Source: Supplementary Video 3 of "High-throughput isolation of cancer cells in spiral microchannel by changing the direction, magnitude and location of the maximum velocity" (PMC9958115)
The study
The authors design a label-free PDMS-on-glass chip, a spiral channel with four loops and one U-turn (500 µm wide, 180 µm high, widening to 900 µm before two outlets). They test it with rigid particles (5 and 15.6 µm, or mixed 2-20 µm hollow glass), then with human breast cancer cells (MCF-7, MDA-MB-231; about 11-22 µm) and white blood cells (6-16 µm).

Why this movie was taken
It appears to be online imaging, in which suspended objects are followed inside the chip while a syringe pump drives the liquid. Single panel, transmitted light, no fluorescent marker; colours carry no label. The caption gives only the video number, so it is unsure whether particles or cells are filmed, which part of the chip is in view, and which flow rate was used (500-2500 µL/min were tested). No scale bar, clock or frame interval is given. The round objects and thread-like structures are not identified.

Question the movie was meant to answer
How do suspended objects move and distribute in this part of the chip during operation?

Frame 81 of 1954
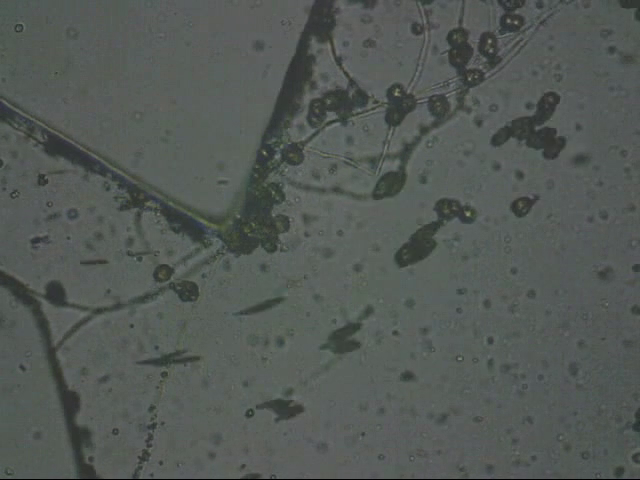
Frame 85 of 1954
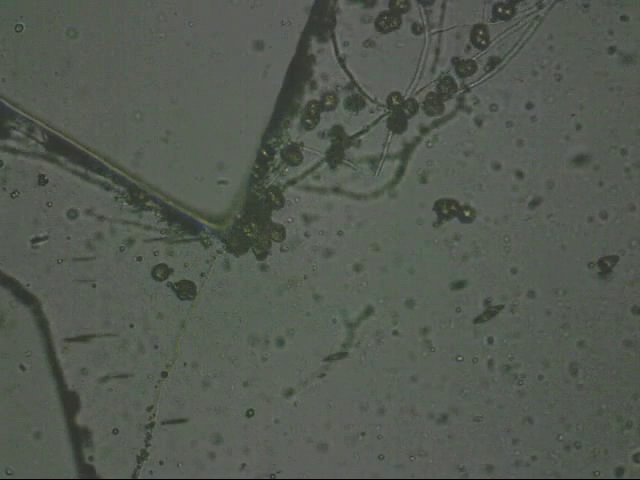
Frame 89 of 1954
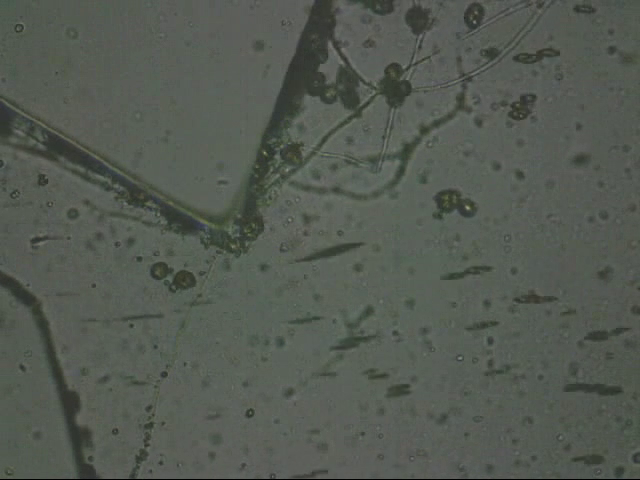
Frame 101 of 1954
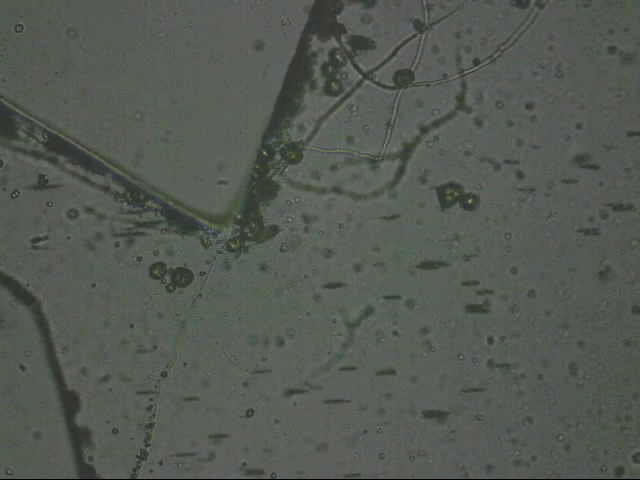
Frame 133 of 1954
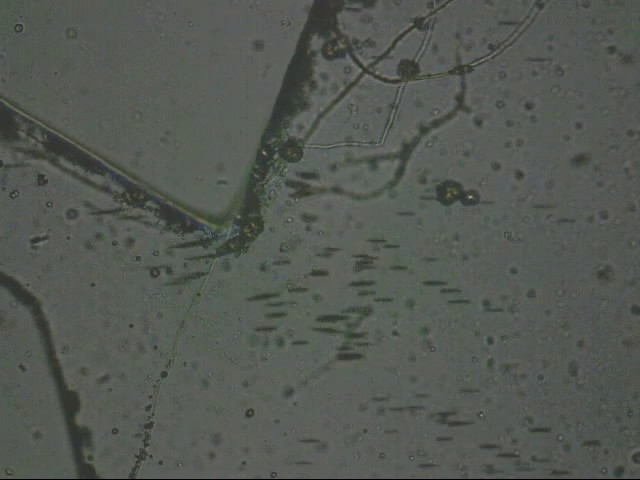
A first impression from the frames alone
The smooth body creeps much faster while it carries its rough partner, then slows. Seen: the notes call this pair anchored and say the smooth body stayed in place when its partner left. Against the fixed branched thread it instead slides toward the formerly netted branch by nearly two of its diameters between frames 85 and 197, including about half a diameter between 173 and 197 as the rough body leaves. Over the next roughly 1200 frames it moves only a little more than one diameter. Inference: the partner added drag, so losing it unloaded a slipping contact and prolonged the hold. This is a natural before-and-after test of load-dependent wall slip. The early stretch also includes the rise in flow, but fast creep continues after distortion levels off.

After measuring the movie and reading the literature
Stuck bead slows after losing its rough partner
In the single case seen, a round body clinging to a flow-channel surface crept about nine times more slowly after the rough lump beside it broke away, but nearby fibres tore loose at almost the same moment, the body had just jumped to a new spot, and it later sped up again alone, so the cause is untested.

What is missing comes first. This is 1 of 1 partner losses in one movie; the two other movies show no channel wall or anchored pair. A proper test needs repeats, fixed flow and an unchanged contact spot, and none is available. One prediction of the load idea, steady fast creep until the partner leaves, failed: speed fell from 0.91 to 0.086 px/frame with the partner still on, then doubled.

The observation itself largely holds. A smooth, bright-centred body about 19-20 px wide sits on a channel surface with a rough body attached, in the expansion before the outlets, while flow is raised to 1.7 ml/min. It slid 1.8 diameters between frames 85 and 197 and 1.4 diameters between 193 and 1413. Leaving out the jump at separation, its speed went from 0.157 to 0.017 px/frame, about nine-fold. The lone speed is close to tracking noise, so the ratio is approximate. Of 307 lone windows, 287 were no faster than the slowest attached window from frame 109 on.

The mechanism is less clear. The rough body was the slower of the two before it left, and lay sideways rather than trailing, so it probably had its own contact (inference). At 177-181 it swung round the smooth body, which jumped 9.7 px, and it was gone at 185. That jump is the best sign of load-driven slip. But the lone body also jumped at 485-489 and 861, and reached 0.45 px/frame just before it was lost at 1445. Of two anchored groups tracked with a neighbour, only this one crept fast.

Two things confound the comparison. The jump moved the body to a new spot that may be stickier, and jumps without a partner also end in slow creep. Fibres and a three-body cluster just downstream disappear or fold away between 189 and 193, as slow creep begins. A fall in flow is not indicated: passing particles became slightly thinner after the loss, 4.17 to 3.78 px. Late in the movie too few particles pass to judge flow.

My reading: two slipping contacts, brief load transfer when one failed, then rest on a new site under less drag. Partner drag was perhaps one contributor (about 0.45), hardly the only cause (about 0.1).

The parts of the paper that I read do not report this; Fig. 11C seems to show the lone body, unremarked. The nearest paper opened, PMC7013535, models single-cell rolling on bonds. Load-dependent slip is established physics, so interest is modest.

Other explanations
1) New contact site: the jump put the body on a stickier or rougher patch. For: lone jumps at 485 and 861 also end in slow creep, and a dark fixed spot is met near 860 and cleared around 1413-1421, when the body speeds up. Against: the spot may lie in another plane. About 0.3 as main cause; it can act together with unloading.
2) Local flow change. Fibres and a three-body cluster just downstream are present at 189 and gone or folded to the wall at 193, when slow creep begins. The pump ramp shows as a tilt change of particles near the pair from about -36 degrees (85-89) to about 0 by 133-141. For: timing. Against: particle shape gives no sign of slower flow after the loss. About 0.12. The late lone speed-up cannot be checked this way: only 2 usable particles over 1300-1390 and 7 over 1390-1441, so it could be flow.
3) Contact ageing after a flow step. For: slowing over 85-133. Against: creep rises again at 133-153 and the drop at separation is sharp. About 0.1.
4) Tracking or drift artefact as the source of the drop: excluded; the shift is many pixels and visible by eye. Below 0.02.
Second anchored group near the tip: over 93-125 its two bodies move only about 1 and 2 px and vanish by 129, against about 8 px for the smooth body in those frames. 1 of 2 anchored groups tracked with a neighbour crept fast; local flow may differ.

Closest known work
Nearest paper that I opened: PMC7013535 (passages only), a model of a single cell rolling on catch bonds in shear flow. Same: contact and flow together set a slow creep speed, with thresholds for detachment. Different: specific bonds, one body, no partner lost; it predicts slower rolling at higher shear in one range. What is left as new: one recorded before-and-after of partner loss, with confounds.
Abstract only: PMC6959371, modelled adhesive regimes and rolling velocity of particles at capillary walls, no doublets in the abstract; PMC5027382, creep-dominated stick-slip of polymer blocks; PMC4366508, creep-to-flow transition in a fluid-sheared granular bed.
Source paper PMC9958115 (opened): no mention found.
In seven searches I saw no paper measuring an anchored particle before and after losing a partner; the search covers titles and abstracts only. That more drag speeds a slipping contact is established knowledge.

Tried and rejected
- First tracker failed on a missing frame number. The next hit its search-window edge and gave false integer positions after about frame 1200; replaced by a frame-to-frame search.
- Shape of passing particles as a flow gauge: good enough to argue against a slowdown at the loss, but near its floor and too sparse (n = 2 and 7) late in the movie.
- Scan of all 327 break points for similar drops: the largest ratios contain the 177-181 jump itself; others follow the 861 jump or lie in noise, so the raw ratio cannot be used as proof of uniqueness.
- Second anchored group as a replicate: both bodies are gone by the next kept frame after 125, with no partner-loss phase seen.
- Other movies: no wall or anchored pair.
- Contact ageing as sole cause: rejected because creep speeds up again at 133-153; judged from segment speeds, no curve fitted.

